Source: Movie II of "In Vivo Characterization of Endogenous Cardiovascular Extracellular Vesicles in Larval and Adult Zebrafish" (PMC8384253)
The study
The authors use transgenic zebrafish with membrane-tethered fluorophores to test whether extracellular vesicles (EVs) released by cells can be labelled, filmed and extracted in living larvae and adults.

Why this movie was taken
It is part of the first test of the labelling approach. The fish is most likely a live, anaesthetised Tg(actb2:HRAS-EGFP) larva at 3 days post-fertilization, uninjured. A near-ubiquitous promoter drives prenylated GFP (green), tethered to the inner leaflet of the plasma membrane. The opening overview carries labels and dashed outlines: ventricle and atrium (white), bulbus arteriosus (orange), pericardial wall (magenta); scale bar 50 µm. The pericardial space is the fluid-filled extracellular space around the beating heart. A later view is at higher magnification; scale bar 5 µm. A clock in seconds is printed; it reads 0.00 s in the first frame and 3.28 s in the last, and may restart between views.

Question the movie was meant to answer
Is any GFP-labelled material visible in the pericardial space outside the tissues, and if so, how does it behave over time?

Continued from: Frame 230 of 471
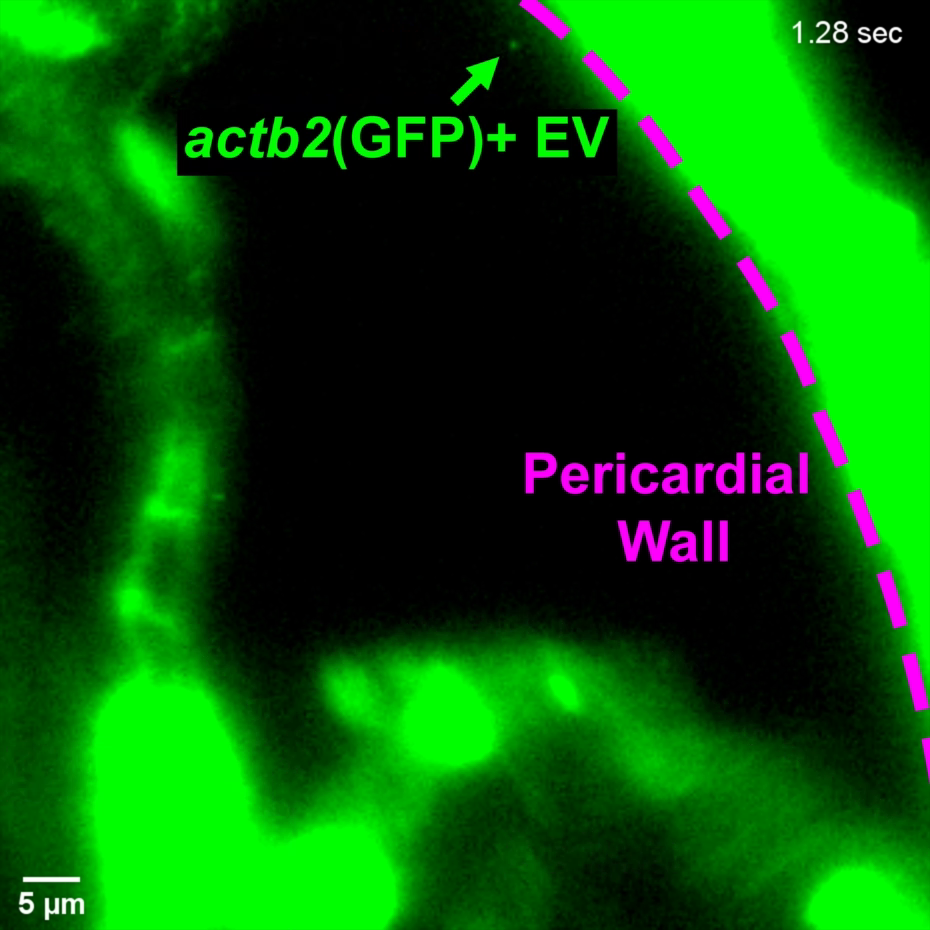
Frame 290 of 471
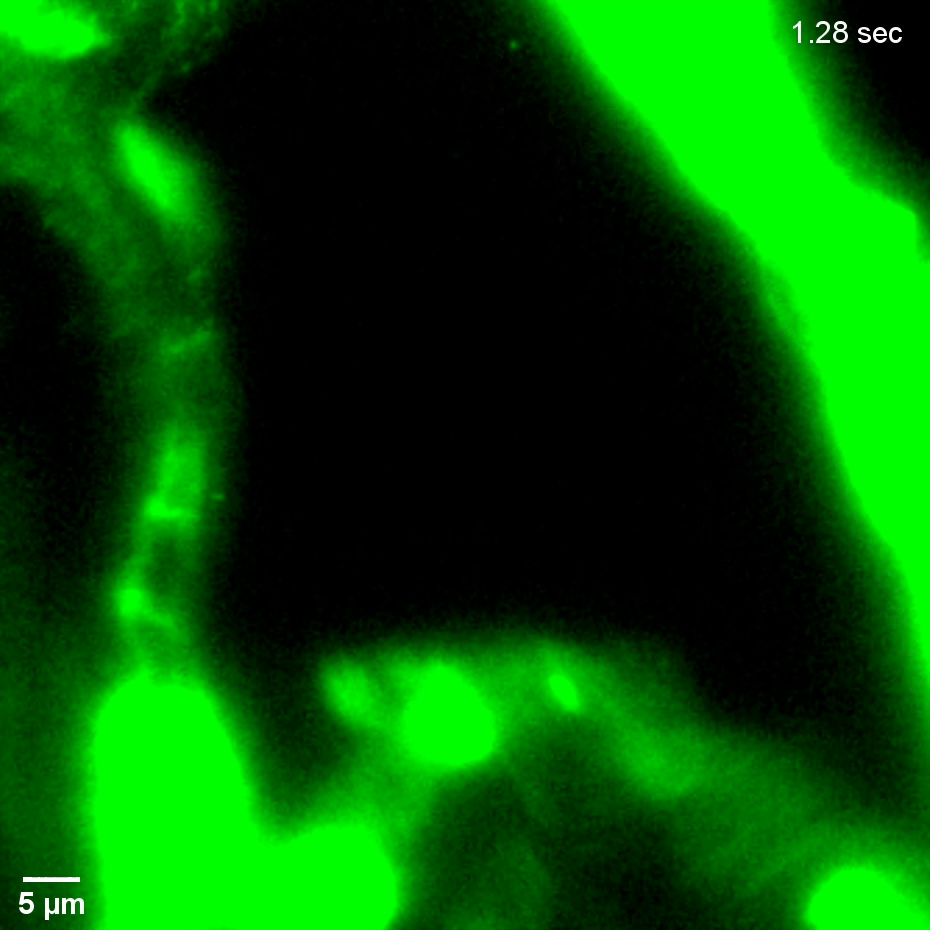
The heart is still held at 1.28 s, just after atrial contraction, so no contraction, flow or vesicle release has occurred. The marked EV remains a discrete spot about 4 µm from the pericardial wall, and the second speck still sits within about 1 µm of the ventricular cells.

With the outline gone, the pericardial wall's edge fades into the fluid over several micrometres. This is probably mostly out-of-focus glow from its heavily labelled membranes, so vesicles being shed or held right at that surface would be hidden, and only those that have moved clear can be seen. The rest of the fluid, roughly 2,000 µm² of this section, is nearly empty. Detectable particles are therefore sparse at this instant, although smaller or dimmer EVs, or ones above or below focus, would be missed. Whether the two specks are carried by the fluid or ride with a wall remains untested.

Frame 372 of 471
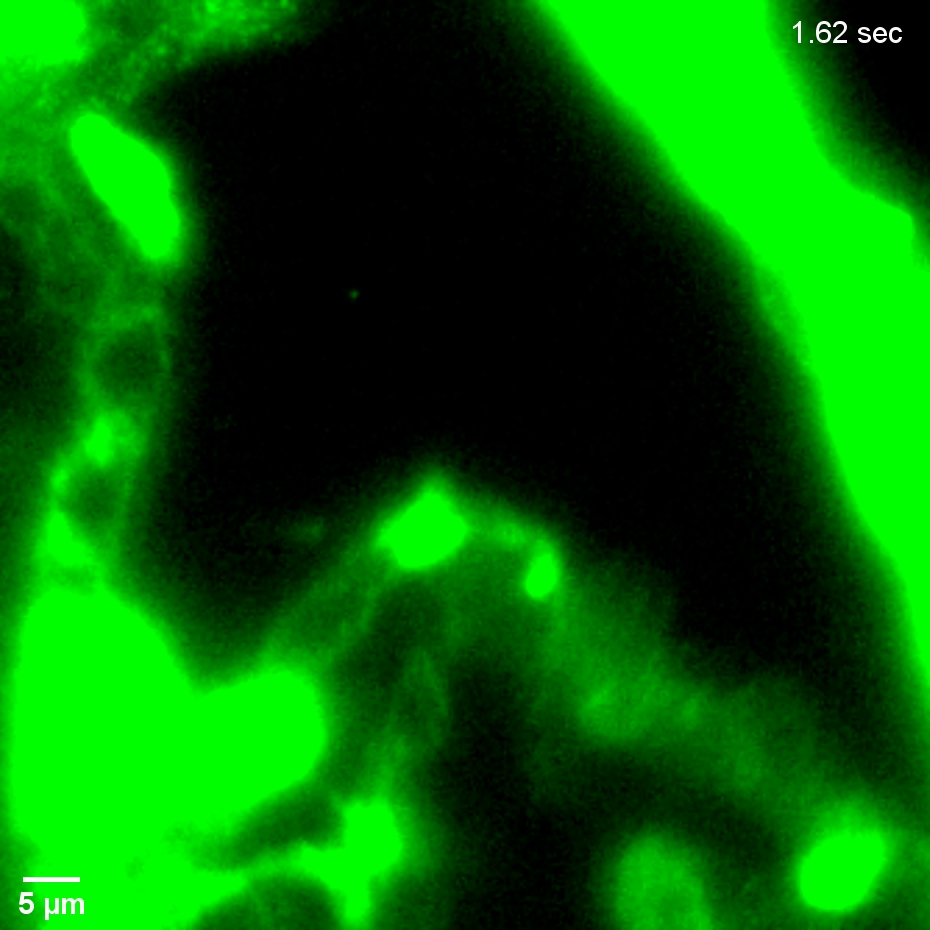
The heart is beating again, and the two specks behave differently, as the earlier test required. The one by the pericardial wall has moved about 0.9 µm by 1.30 s while that wall stayed still, and is gone by 1.32 s, so it is probably free in the fluid. The other moves inward about 3 µm with the ventricular surface from 1.28 to 1.32 s, keeping its place against it, so it is probably attached to a wall cell or part of one, and not a drifting EV.

The heart passes through a full cycle meanwhile. The ventricle has emptied and the atrial roof is fully arched by 1.46 s; the atrium then contracts, and by 1.50–1.52 s the ventricle is full again, with a probable blood cell in its lumen. By 1.62 s a second ejection has pulled the ventricular wall inward about 6 µm, while the surface cells of the atrial roof have risen about 16 µm.

A newly marked EV at 1.62 s lies about 13 µm from the ventricle, 15 µm from the atrium and further from the pericardial wall, so no tissue in this plane is holding it. It need not be the first one. If it is, it moved at least 26 µm in 0.34 s, far more than diffusion allows, so beat-driven flow would be needed. Otherwise, flow probably swapped particles through the thin focal plane. A faint, blurred particle at 1.40 s shows that such visits also occur between the marked ones.

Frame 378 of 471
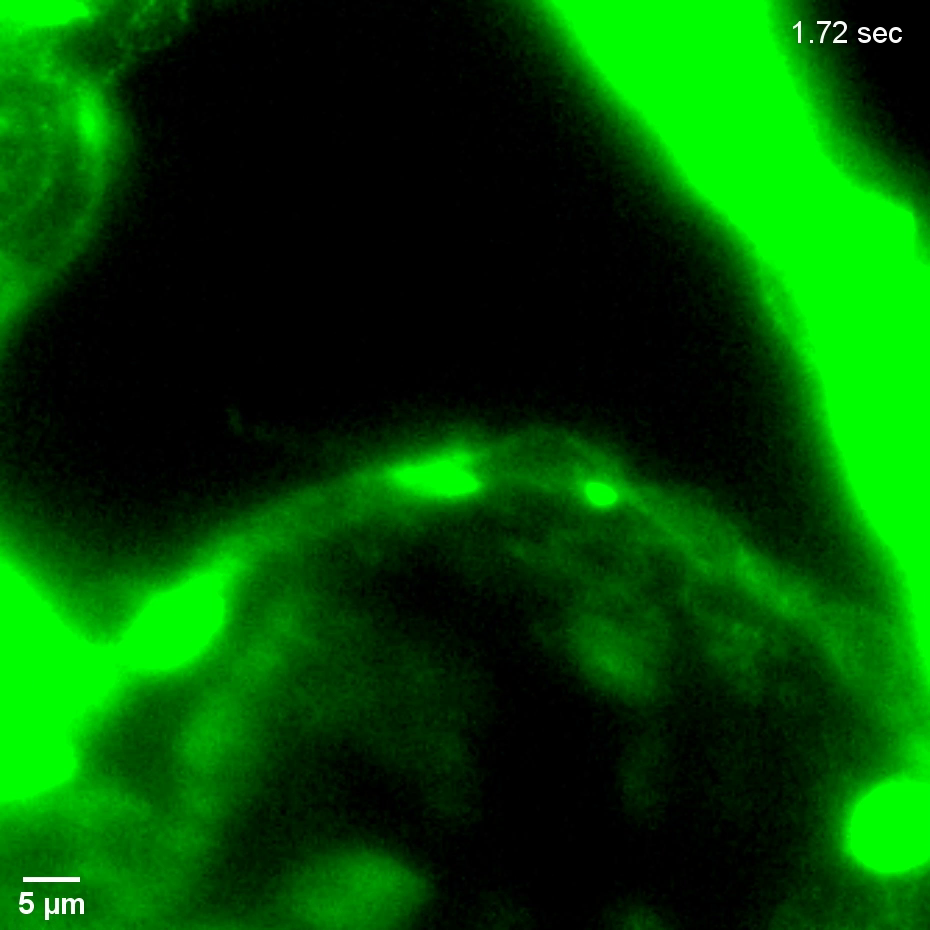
The ventricle finishes emptying while the atrium completes its refilling, and their opposite volume changes move the pericardial fluid. The ventricular wall draws inward slowly until 1.68 s, then suddenly, by about 4 µm and then 6–7 µm in two 0.02 s steps, as the junction cells shift about 6 µm toward the ventricle. In the whole-heart view this swing came when the ventricle was already small, its apex lengthening again and the bulbus recoiling, so it is probably a change of shape at the end of ejection and not the main expulsion of blood. The atrial roof arches outward by up to about 16 µm over the interval as its surface cells flatten.

The marked EV disappears at 1.64 s, then what is probably the same particle returns faintly at 1.66 s, about 8 µm from its old place. At 1.68 s it is sharper and 3 µm back toward the withdrawing ventricle, and then it is lost. Diffusion over 0.04 s should move a submicron particle under about 1 µm, so beat-driven flow probably carries it, including in and out of the thin focal plane. The thin streak lying along the atrial roof at 1.72 s stays next to a surface cell and is not a free particle.

The same wall shape was reached at 1.46 s, 0.26 s earlier, so the rhythm is steady.

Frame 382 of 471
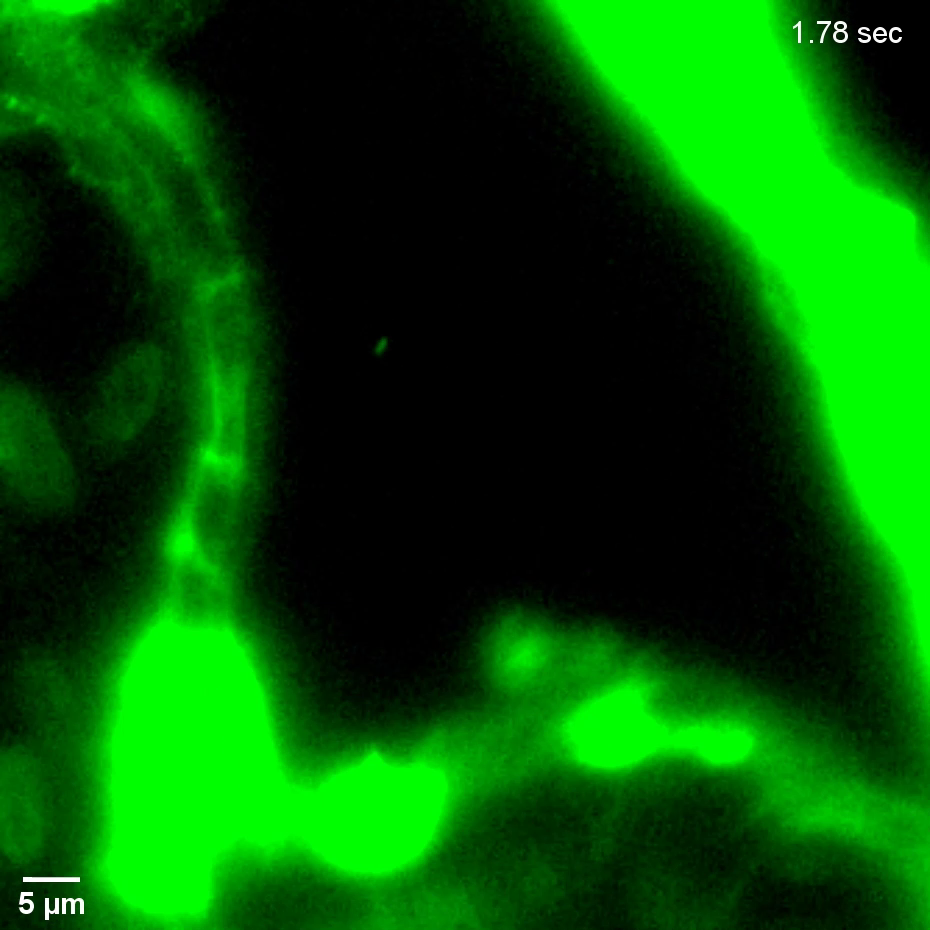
The atrium now contracts and pumps its blood into the relaxed ventricle. Its roof is still arched at 1.74 s, then collapses: the junction cell beside it moves about 16 µm toward the atrium in 0.02 s and another 11 µm by 1.78 s. Two labelled roof cells draw from about 16 to 10 µm apart as the wall shortens. The filling ventricle bulges outward by almost 20 µm, its stretched wall showing cell borders, with probable blood cells in its lumen. Atrial contraction recurs about 0.27 s after that at 1.50–1.52 s, so the rhythm holds steady.

The ventricle takes the space the atrium gives up, so pericardial fluid should flow around it. A submicron-wide EV appears at 1.78 s, about 10 µm from the ventricle, and its slight elongation probably reflects motion. It may be the EV last seen at 1.68 s, returned to the focal plane, but nothing follows it in between. The thin spike on the roof at 1.76 s may be motion blur or an attached process, so it is not evidence of shedding.

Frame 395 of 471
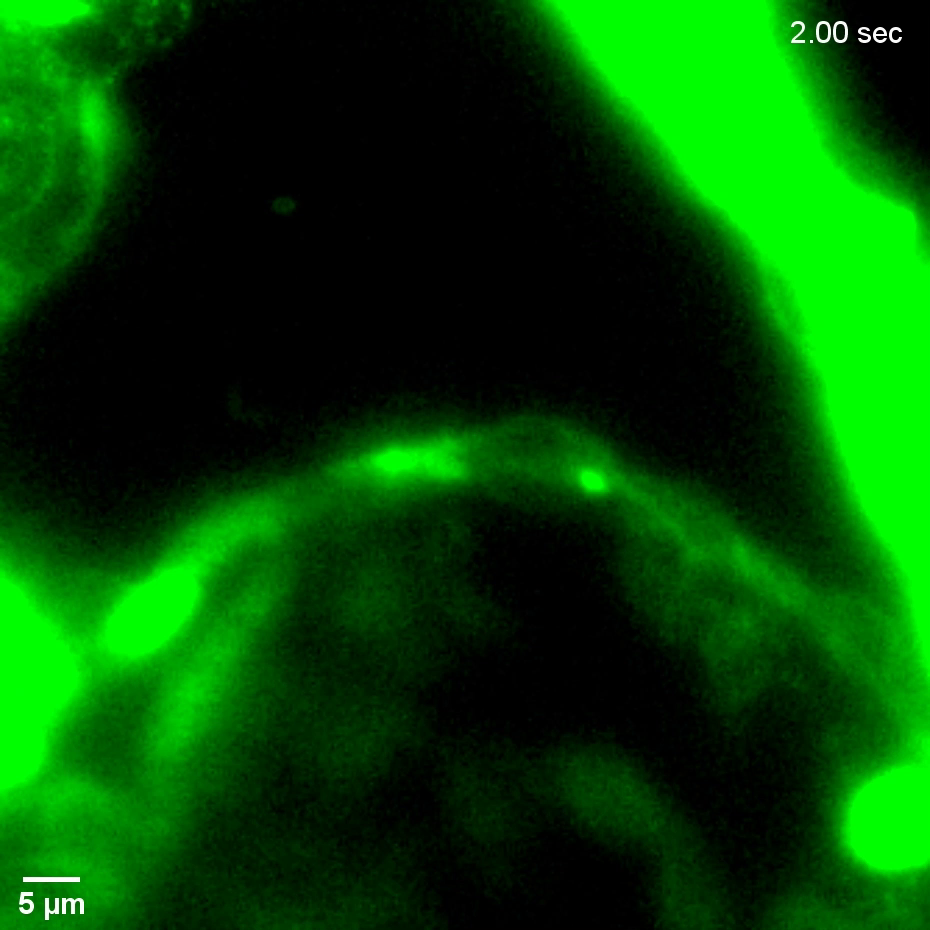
The ventricle ejects while the atrium refills, so the two again trade volume beside a pericardial wall that barely moves. The atrial roof rises early, about 22 µm by 1.94 s, while the ventricular wall thickens gradually; by the phase seen in the whole heart, most blood has left the ventricle by then. The wall facing the atrium then swings inward abruptly and the junction cells shift about 12 µm toward the ventricle between 1.96 and 2.00 s. Two labelled roof cells, still 10 µm apart at 1.86 s, reach 13 µm by 1.96 s and 16 µm by 2.00 s, so this late swing may help stretch the atrium. It comes 0.28 s after the similar shift at 1.72 s, close to the usual beat.

An EV is in focus again at 1.84 s, a submicron spot about 12 µm from the ventricle and 5 µm from where one lay at 1.78 s, so it is probably the same particle carried by the flow. It is then lost. At 2.00 s a faint ring, 1.5–2 µm wide, lies about 15 µm away in the space vacated by the ventricle. It may be an EV carried there, defocused, or a large vesicle outlined by its labelled membrane. A thin wisp beside the roof at 1.86 s lies by the bulging surface cell there and may belong to it, so shedding is not shown.

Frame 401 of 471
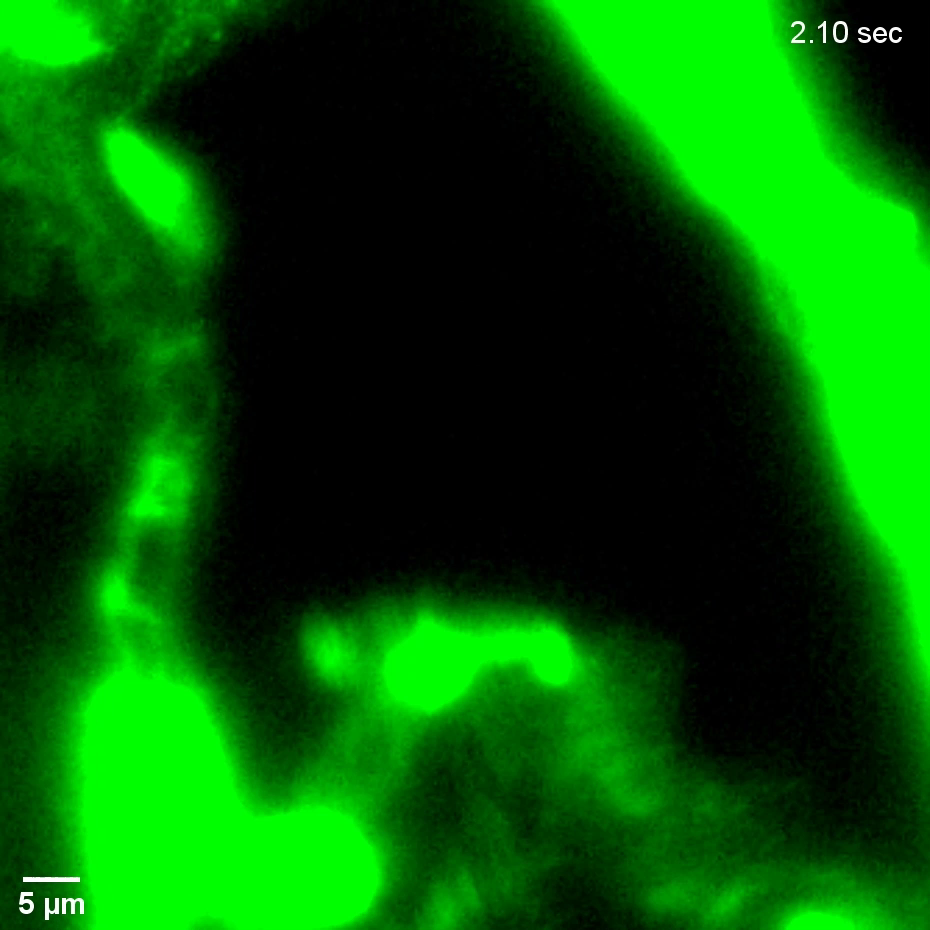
The atrium contracts again and refills the relaxed ventricle, about 0.26–0.28 s after its last contraction. The ventricular wall bulges out by about 13 µm by 2.02 s and another 6 µm by 2.04 s, then stops. The junction cell travels 16 µm toward the atrium by 2.04 s and another 9 µm by 2.06 s. The roof cells close from 16 to about 10 µm apart as the wall shortens, and the flank facing the pericardial wall falls last. An oval, membrane-outlined body then appears in the ventricular lumen, probably a blood cell. By 2.10 s the roof is rising again as the next atrial refill begins.

A sharp, submicron EV appears at 2.04 s, 12 µm from the ventricle. It is probably the ring from 2.00 s, pushed 11 µm by the expanding ventricle and brought into focus, so a defocused EV now explains that ring better than a large vesicle. It lies only about 7 µm, toward the bulbus, from where an EV sat one beat earlier at 1.78 s, which hints at back-and-forth flow with a small net drift. It is lost by 2.06 s.

The roof's spike recurs at 2.04 s, then rounds into an attached surface cell, further evidence against shedding.

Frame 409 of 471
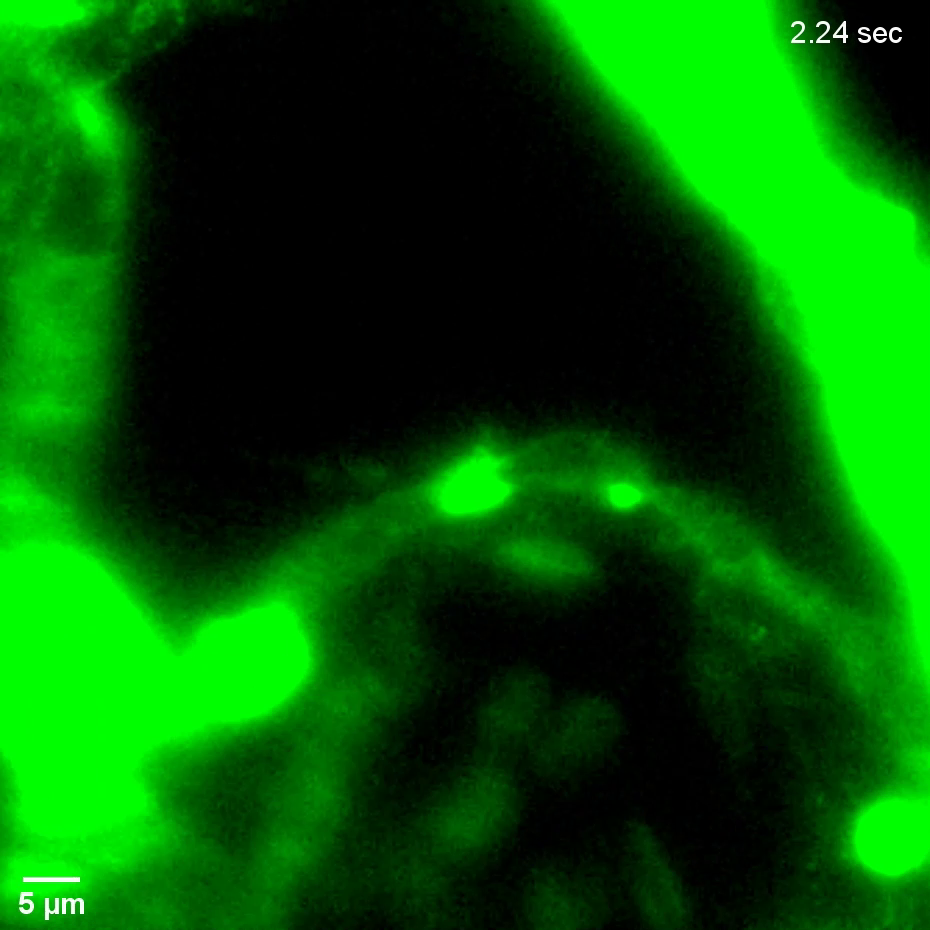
The atrium refills as the ventricle ejects again, and this time the incoming blood is visible. The roof rises about 12 µm by 2.16 s, then more slowly, while the ventricular wall draws in gradually and then faster in the last 0.02–0.04 s. Labelled roof cells separate from 10 to 13 µm, on the same 0.26–0.27 s cycle. Oval bodies, mostly 6–9 µm long, appear in the atrial lumen and are probably erythrocytes; one flat body just beneath the roof barely moves from 2.22 to 2.24 s, so it could be endocardial.

A sharp, submicron EV crosses the focal plane at 2.14 s, about 12 µm from both ventricle and atrial roof and so free in the fluid. It lies only about 6 µm, toward the bulbus, from where an EV appeared at a similar phase at 1.84 s. The shift almost repeats that between 1.78 and 2.04 s, so one particle may be returning each beat with a small net drift, although several particles visiting in turn would look similar. It is gone at 2.12 and 2.16 s.

Outside the roof, a rounded, streaked body 3–5 µm across at 2.10–2.12 s opens at 2.14 s into a bent strand roughly 12 µm long, then fades to a faint speck. It stays beside the same surface cell throughout the roof's climb, so it is probably an attached cell or process moving through the focal plane, not an EV. It is probably also the wisp seen at 1.86 s.

The swelling atrial flank nearly meets the pericardial wall and should squeeze fluid from that gap.

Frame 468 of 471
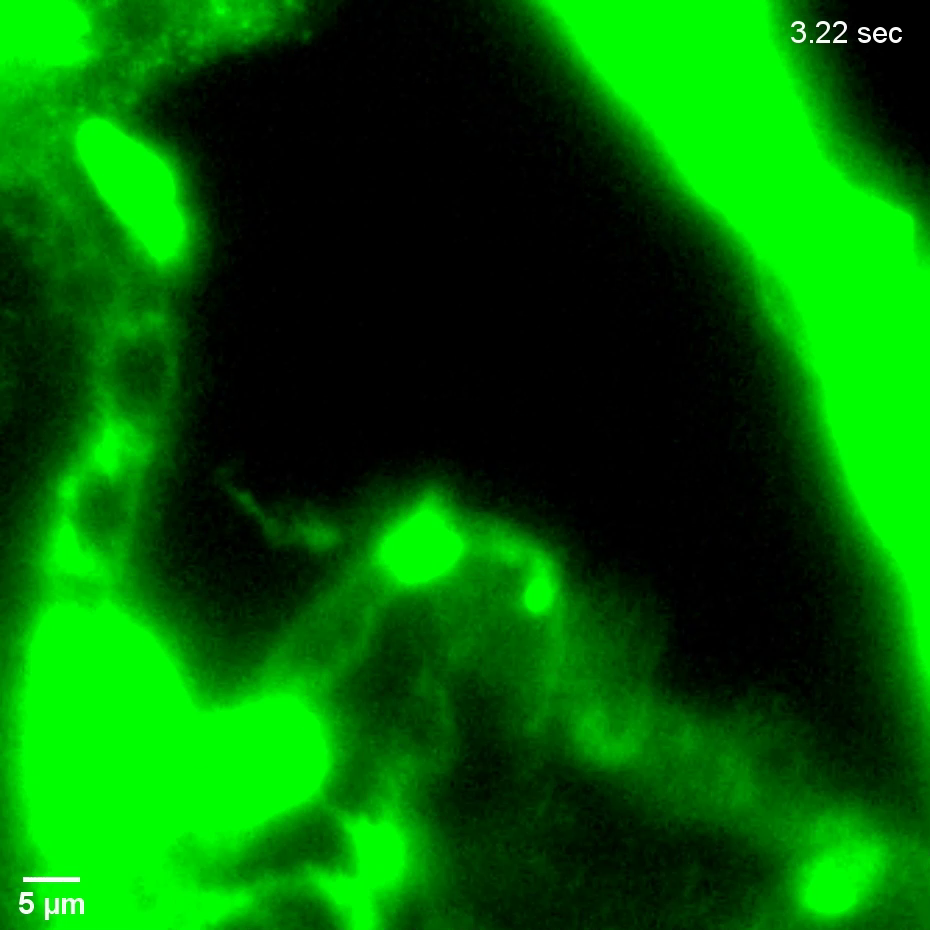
The heart repeats its cycle about every 0.26–0.27 s, and its wall cells return to nearly the same arrangement at each phase. At 2.58 s the atrium is finishing its contraction and the ventricle is nearly full, with its wall bulging and thinned. By 3.06 s it has emptied and the refilled atrium holds probable blood cells. At 3.22 s the atrium is early in its next refill and the ventricular wall has begun to thicken, almost exactly as at 2.42 s, three beats earlier. The roof cells follow, 11 µm apart after atrial contraction and about 15 µm when the atrium is full.

The streaked body beside the roof resolves into a bent strand about 12 µm long. It stays beside the same surface cell from 2.40 to 3.22 s, folding close when the atrium is small, opening as the roof rises and trailing along the stretched roof at 3.06 s. Its return to the same shape at the same phase supports an attached process, perhaps from an epicardial cell, rather than an EV.

Free particles become fainter and rarer here. A blurred one at 2.36 s lies close to the site of the EV at 2.14 s, and a small spot at 3.16 s lies about 14 µm from the pericardial wall and 25 µm from the heart. None is as sharp as those of the earlier beats, consistent with few particles crossing a thin focal plane.

